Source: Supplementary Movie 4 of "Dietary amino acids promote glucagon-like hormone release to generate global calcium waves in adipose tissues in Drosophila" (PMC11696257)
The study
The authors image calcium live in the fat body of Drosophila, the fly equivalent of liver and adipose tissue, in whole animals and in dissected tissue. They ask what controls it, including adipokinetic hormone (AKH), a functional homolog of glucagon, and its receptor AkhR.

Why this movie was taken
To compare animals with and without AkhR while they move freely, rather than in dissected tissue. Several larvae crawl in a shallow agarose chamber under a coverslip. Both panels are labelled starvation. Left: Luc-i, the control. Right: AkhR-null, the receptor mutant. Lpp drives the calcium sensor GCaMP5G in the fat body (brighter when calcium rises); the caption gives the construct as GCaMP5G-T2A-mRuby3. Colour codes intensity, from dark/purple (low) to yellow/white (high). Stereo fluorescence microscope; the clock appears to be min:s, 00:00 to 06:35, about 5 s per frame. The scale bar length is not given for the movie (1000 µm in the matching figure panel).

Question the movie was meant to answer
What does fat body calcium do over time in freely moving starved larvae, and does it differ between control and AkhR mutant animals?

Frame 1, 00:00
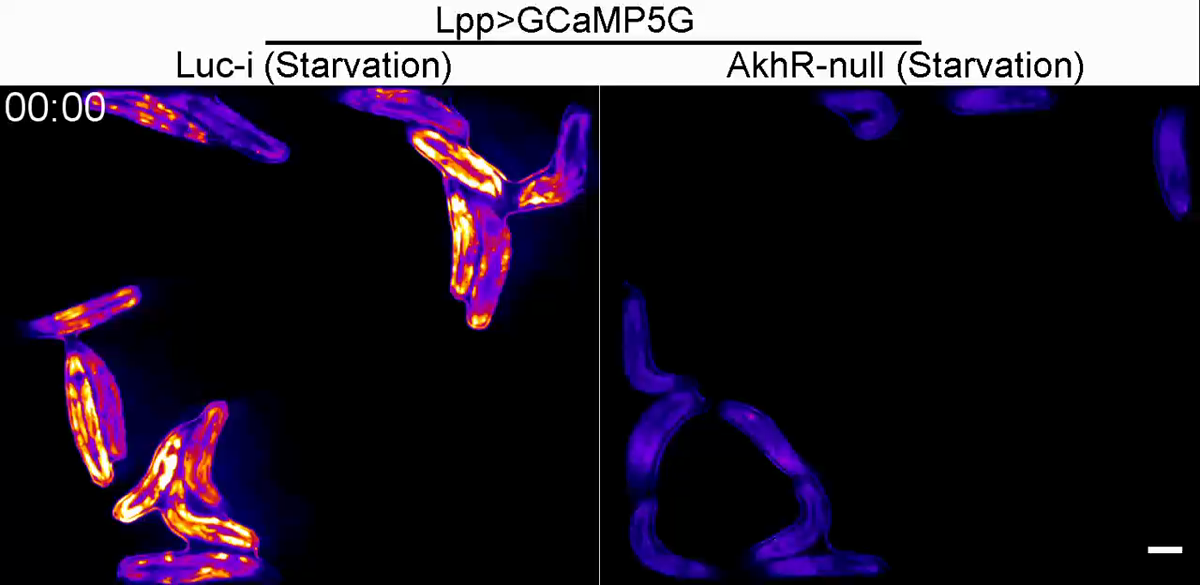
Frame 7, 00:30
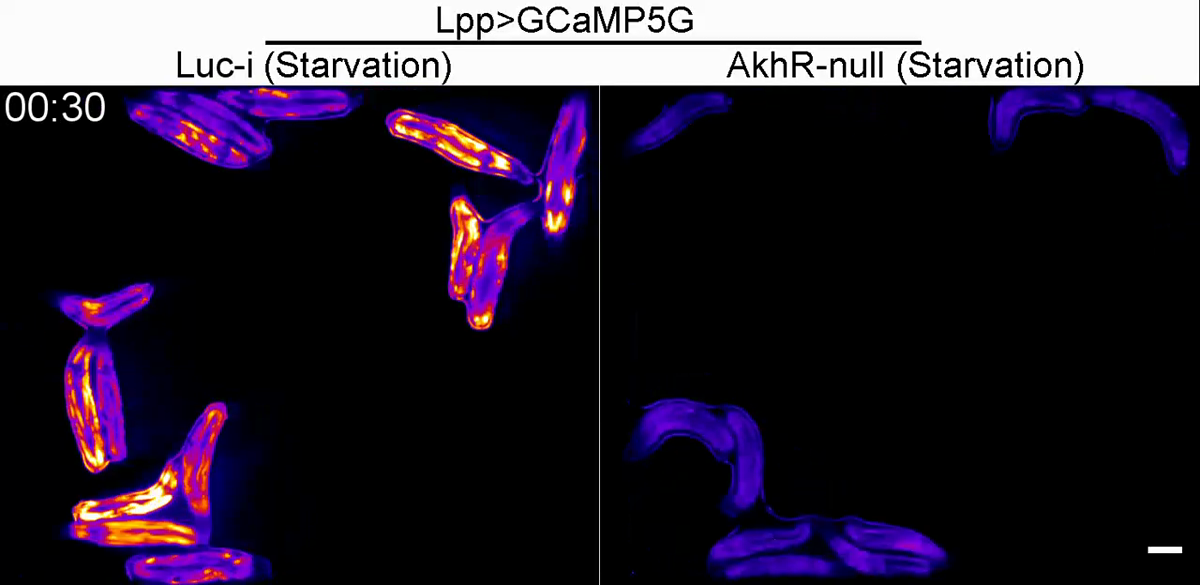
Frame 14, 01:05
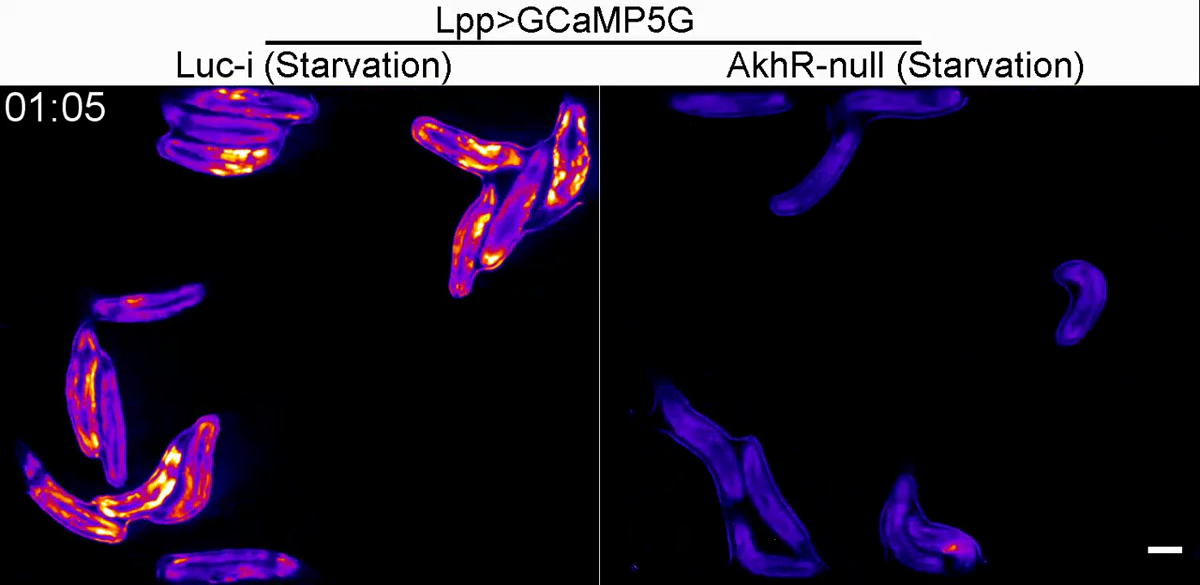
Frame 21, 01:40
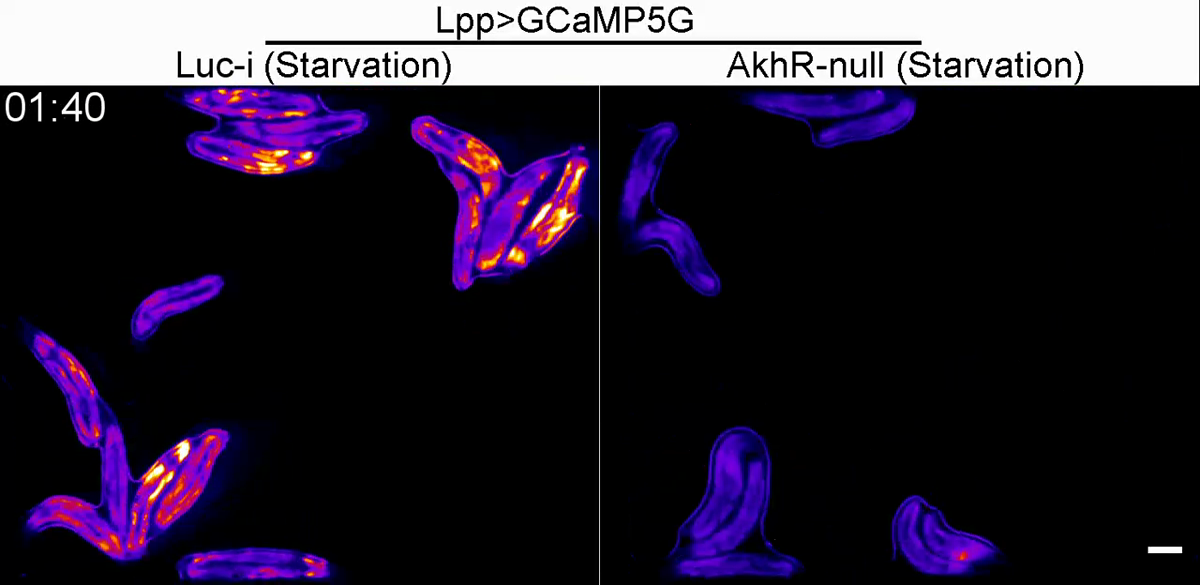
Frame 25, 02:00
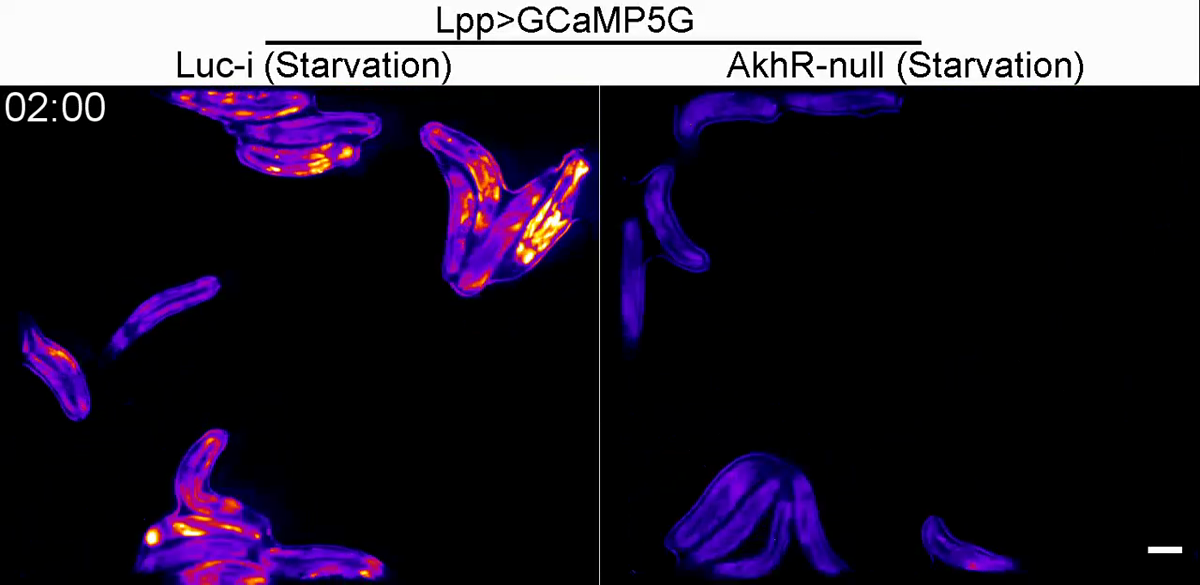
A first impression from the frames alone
One continuously traceable control goes through a full bright, low, bright sequence and ends in a near-saturated plateau lasting over 1.5 minutes. Seen: linking the sheets, these three animals from the notes appear to be one larva. Its lobes are bright along most of the body at 00:00. Signal withdraws from one end by about 01:40, leaving a mid-body stretch to 02:40. The opposite end brightens near 03:00 to 03:45, both flank bands fill by 04:00 to 04:25, and the signal is near-saturated by 04:50 and stays high to the end. Established: an immobilised larva in the same study has whole-body rises every 4 to 5 min. Inference: a crawling larva can show a similar return interval, but the second rise does not fall within about 1.5 minutes as the first did. That would mean one fat body can switch from an oscillating to a tonic state, perhaps as AKH rises or calcium clearance lags. One cycle does not prove periodicity, and rolling could shape the end-to-end order.

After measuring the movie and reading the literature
One crawling larva's fat stays calcium-bright unusually long
In one starved, freely crawling fly larva, fat body calcium fell, came back from the head end, and then stayed high along most of the body for over two and a half minutes until the film ended, longer than the waves measured in two immobilised control larvae.

Fly fat body calcium rises in waves when the starvation hormone AKH arrives from the head. The first reader followed one crawling control larva through bright, low and bright again, and proposed that its fat body had moved from oscillating to sustained calcium.

What is missing comes first. The film ends before the signal falls, shows no red reference channel, and clips about a tenth of the animal's pixels. The sustained-state claim cannot be tested without those, and it rests on one event in one larva.

The observation itself holds. I followed the animal in all 80 frames; its outline overlaps the previous one by at least 75% at every step. After straightening, its mean falls from 145 to 81 by 125 s and climbs to 158 at 285 s. It recrosses half at 230 s and is at 145 when the film stops at 395 s. The head fifth rises at 215 s and the tail fifth at 260 s, though the middle fifths are not in order. This fits the head-to-tail wave and in vivo periods the paper describes.

The second bright phase is long: at least 165 s above half, against 95 s for each of two waves in an immobilised larva and about 40-80 s per body third in another. Peak widths plotted for dissected control cells are roughly 60-110 s. Most flank positions stay bright for 140-180 s; head and tail tips are patchier.

Several measurements pull against a special state. The first bright phase had no recorded start, so the reader's contrast between the two phases fails. The mid-body never fully darkened, and the plateau mean already drifts down. Nor is this larva clearly alone: at threshold 130 it is the only one of 35 linked bright patches to last 160 s, but at 110 a second patch, where two larvae touch, lasts 195 s, and at 150 none does. In starved Movie 13 the longest linked larva-sized spell was 65 s, under a different display gain.

Rolling or focus alone is unlikely, since crawling AkhR mutants stay below a third of the range. The simplest account is one long AKH-driven wave cut off by the end of the clip; the role of AKH in this animal is inferred. Sustained elevation is known in dissected fat at extreme AKH. The authors told reviewers that elevation of all fat cells is 'not observed in vivo'. This larva comes close at low resolution, but does not overturn that. Their 20 min recordings could settle it.

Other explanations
1. True change from oscillating to sustained calcium (the reader's reading), about 15%. For: 140-180 s unbroken at most positions of 1 larva; very high AKH gives one long decaying elevation in dissected fat (Supp Fig 3A). Against: no seen end, first phase has no start, slow decline already present.
2. Merged waves or cells out of step, averaged at low resolution, about 13%. For: immobilised Akh-overexpressing larvae hold a high average with a changing mosaic; clipping could hide ripple. Against: the lobes look continuous.
3. Rolling, focus, pressing or crowding, about 6%. For: no ratio; the animal lies against others; the dim neighbour's median rises from 53 to 75 around frames 51-54, so scattered light is possible. Against: both flanks visible throughout; a tail-side spot stays in place through frames 21-42; crawling AkhR-null larvae never reach this range.
4. Identity swap, about 1%.

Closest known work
PMC11696257 (source, opened): same head-to-tail wave and period range, and prolonged elevation in dissected fat at extreme AKH. Left as new: one trace of a wild-type-receptor crawling larva staying high for at least 165 s.
PMC11213180 (preprint of the same study, passages opened): same claims; sustained elevation reported after SERCA knockdown.
PMC4980486 (wing disc calcium waves) and PMC6180170 (liver lobule calcium waves): abstracts seen only, not opened.
That strong agonist can turn oscillations into a plateau is established knowledge in hepatocytes; checks retrieved no paper to cite for it.

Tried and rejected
Identity swap and repeated frames: rejected. First midline pass was off-centre in frames 31-43; redrawn. Flank persistence uses the first pass, well centred after frame 45.
Uniqueness within the film: not established. At threshold 130, 1 of 35 linked bright blobs lasts 160 s or more, this larva. At threshold 110 there are 2 of 70; the second, 195 s, lies in the right-hand group where two larvae touch. At threshold 150 there are 0 of 21, this larva reaching 145 s. So the count depends on threshold, and links break or merge at contacts. Five rough strips on the right diagonal larva give means of 96-120 (no overlay check): a second animal may stay moderately bright, with far less clipping (1-2.5%).
Movie 13: the 400 s 'blob' is the panel border, discarded.
Boxes meant for the dim lower-left larva missed it and are not used.

